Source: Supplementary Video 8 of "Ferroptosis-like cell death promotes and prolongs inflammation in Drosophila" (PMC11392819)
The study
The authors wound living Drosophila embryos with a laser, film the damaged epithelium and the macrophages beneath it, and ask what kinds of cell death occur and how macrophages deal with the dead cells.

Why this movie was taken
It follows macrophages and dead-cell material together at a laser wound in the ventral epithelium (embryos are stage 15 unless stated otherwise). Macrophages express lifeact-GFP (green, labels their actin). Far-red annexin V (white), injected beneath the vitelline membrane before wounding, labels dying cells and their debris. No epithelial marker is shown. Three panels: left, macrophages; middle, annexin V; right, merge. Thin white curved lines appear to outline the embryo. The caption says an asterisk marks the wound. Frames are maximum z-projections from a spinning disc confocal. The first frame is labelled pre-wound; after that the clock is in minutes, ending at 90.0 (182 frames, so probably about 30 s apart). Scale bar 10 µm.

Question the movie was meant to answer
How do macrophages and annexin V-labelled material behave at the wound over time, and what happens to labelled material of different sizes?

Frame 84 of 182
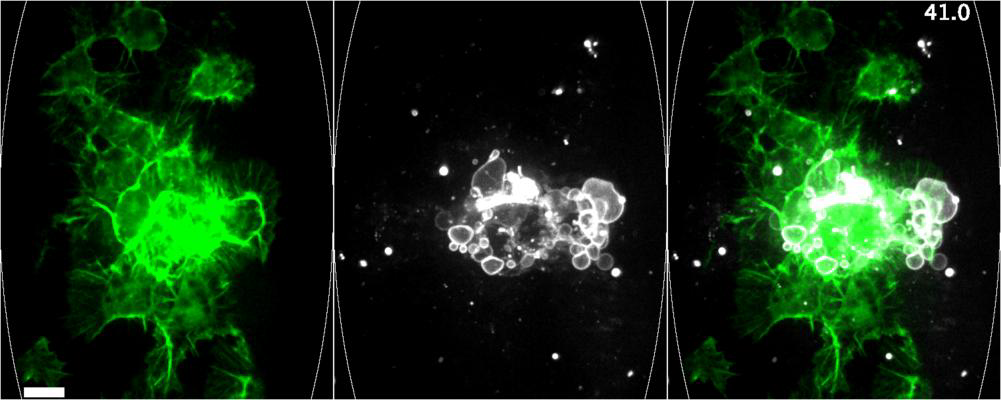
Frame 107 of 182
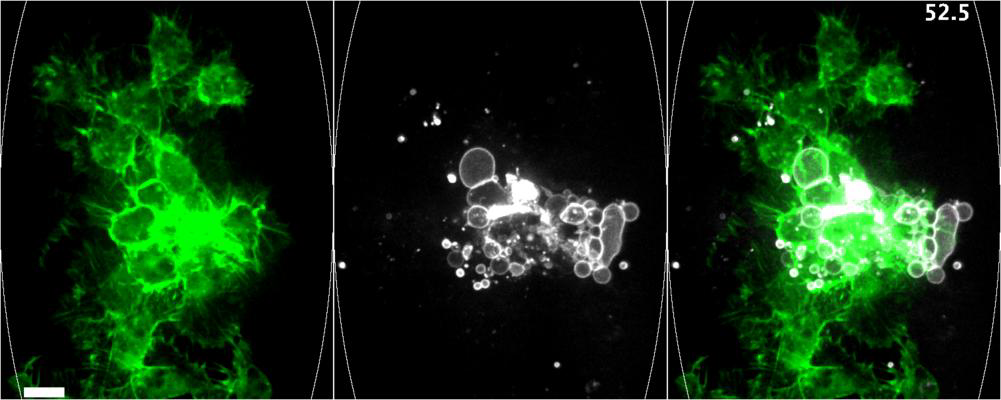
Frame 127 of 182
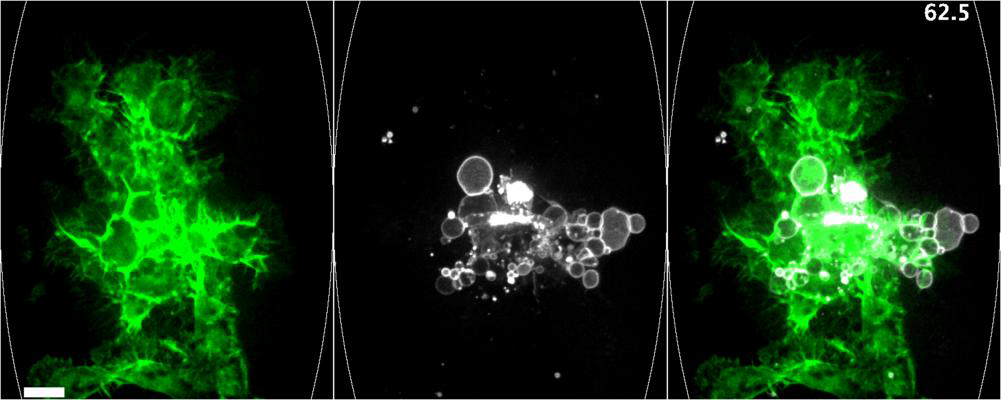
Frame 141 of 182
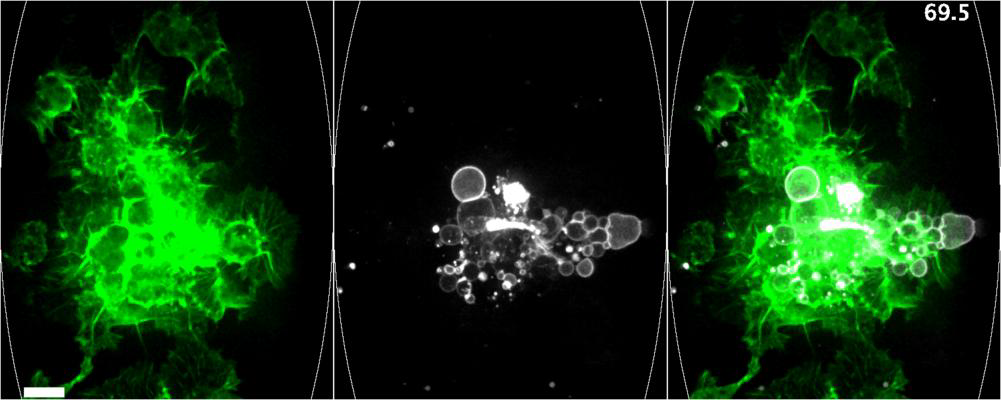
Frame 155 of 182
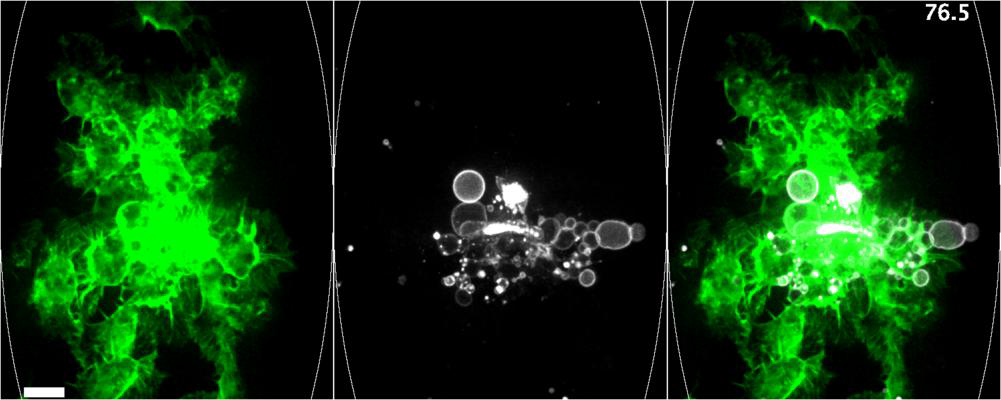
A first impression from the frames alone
A stable outside sphere may become a 5 µm vesicle with inner spots whose shell fades: a possible slow uptake of a large target. A sphere about 6-7 µm wide sits outside the mass at 33-38 min. By 40.5 min a deformed sac of similar size lies about 7 µm further in. By 51-52 min a rounded vesicle of about 5 µm lies beside the bar, and from about 64 min it contains bright spots that change position while its annexin V outline becomes dimmer, very faint by 80-85 min. It borders an actin-edged dark hollow. If it is the same object throughout, it is the best candidate for a large sac reduced and then processed inside a macrophage, which would soften the conclusion that large sacs are never taken in. Continuity is uncertain: a faint ring remains near the old position at 41-46 min, so the sphere may have divided, or there may be two objects.

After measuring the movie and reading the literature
One large dead-cell sac is probably swallowed whole
At a fly embryo wound, one swollen sac of dead-cell membrane almost 6 µm across is gripped by a macrophage, is probably taken in nearly whole, and then slowly loses its label over about 40 minutes; this is one example of an uncommon event that the authors already plot.

When epithelial cells die at a laser wound they swell into annexin V-labelled sacs, and the paper argues that macrophages handle large ones badly. The first reader suspected that one large sac was nevertheless taken in. It probably was, but this is one sac in one movie, and complete sealing cannot be tested without z-slices or a phagosome marker.

The sac is a smooth sphere, median 5.8 µm across, resting outside from 31 to 38 min. From 38.5 min it moves inward. Bright actin occupies 58% of its surroundings at 37 min, 92% at 39 min and all at 40.5-41 min, dipping to 83% soon after. It is squeezed, drawn past the wound edge on a neck, and rounds up beside the bar of dead membrane at about 48 min. I followed it through each 30 s frame; the hardest step is 97 to 98, where the outlines overlap. The faint ring that worried the reader is a separate body.

It then travels with a macrophage body as a dark disc in the lifeact signal, centre about 101 against 219-228 at the rim. This is not proof alone: a larger sac that the authors mark as outside has an actin rim too, and at one time a similar hole. More telling, the tracked shell falls from 181 to 51 between about 49 and 86 min, half-time 19-26 min, while 2 of 2 comparison sacs do not fade at 61-90 min. Some dimming at 47-50 min is general. Its diameter falls only to 5.1 µm, and other sacs shrink as much. Inner spots appear by 43-50 min, earlier than reported, and may lie on the surface.

So the event is seen; enclosure is inferred; digestion is untested. An open cup is the main rival.

Among the other movies, one UV-killed cell is enclosed and carried off and another breaks up. The two other wound movies stop at 29 min.

The paper largely covers the point. Fig. 5d is this embryo, and its 60 min barbed arrow marks this vesicle as debris in a macrophage. Fig. 5e plots a few engulfed particles as large or larger, and the text says whole uptake is rare, not absent. Large cups in these macrophages are known, as is slow loss of a non-apoptotic corpse in worms. What remains is a timed example of late capture, after the paper's 30-min scoring period. It does not overturn the conclusion.

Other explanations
1. Held in an open cup or overlying the macrophage, never sealed: about 0.14. For: projection; sac T shows rim and partial hole while scored as unengulfed; paper reports envelopment rarely reaching 100% for single corpses. Against: carried with the cell body for about 45 min; only this sac fades while T and RT do not.
2. Two objects (sphere lost, another vesicle takes its place): about 0.08. For: crowding and dim neighbour at 97-98. Against: overlapping outlines, similar brightness and size.
3. Fading not from processing: about 0.45 together, as annexin V unbinding, deeper position or loss in focus. Field-wide bleaching or display change is rejected for 61-90 min by T and RT, but general dimming contributes at 47-50 min.
4. Inner spots lie on the surface or are other particles in projection: cannot tell, about 0.5.
5. Division of the sphere: rejected; the faint ring coexisted with the intact sphere.

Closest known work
PMC11392819 (source; opened) is nearest: same embryo, vesicle marked as in-macrophage debris, rare large engulfed debris plotted, intact uptake of a UV corpse shown in z. Left as new: the outside-to-inside track of this one sac and the timing of its label loss.
PMC7262594 (opened, passages): stage 15 macrophages enclose UV corpses in cups often near 10 µm wide, some >75 µm², and engulf necrotic debris at laser wounds. Same: large-target uptake. Differs: no post-uptake label timing in the passages read.
PMC11581207 (opened, passages): C. elegans polar body, a non-apoptotic corpse; membrane breakdown about 10 min and loss of cargo label about 86 min after internalisation. Same: non-apoptotic corpse processed over tens of minutes. Differs: species, phagocyte, reporter.
PMC7612538, PMC6962235, PMC4922577: search openings only, not opened.

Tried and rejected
Sphere division (second object alongside). Field-wide bleaching at 61-90 min (two comparison sacs). Field shift at frames 72-103 (none). First contour run had wrong seeds at 114-120 and was redone; outlines remain unreliable at 91-97. Spot counts too noisy for a trend. Brightening at capture is partly general drift and near saturation, so no claim that annexin concentrates. Shrinkage not specific. Second small sac not counted. Lifeact rim and hole not specific enough alone, because sac T shows them in part. Status of T as outside comes from the paper's arrow and its position, not z-slices.

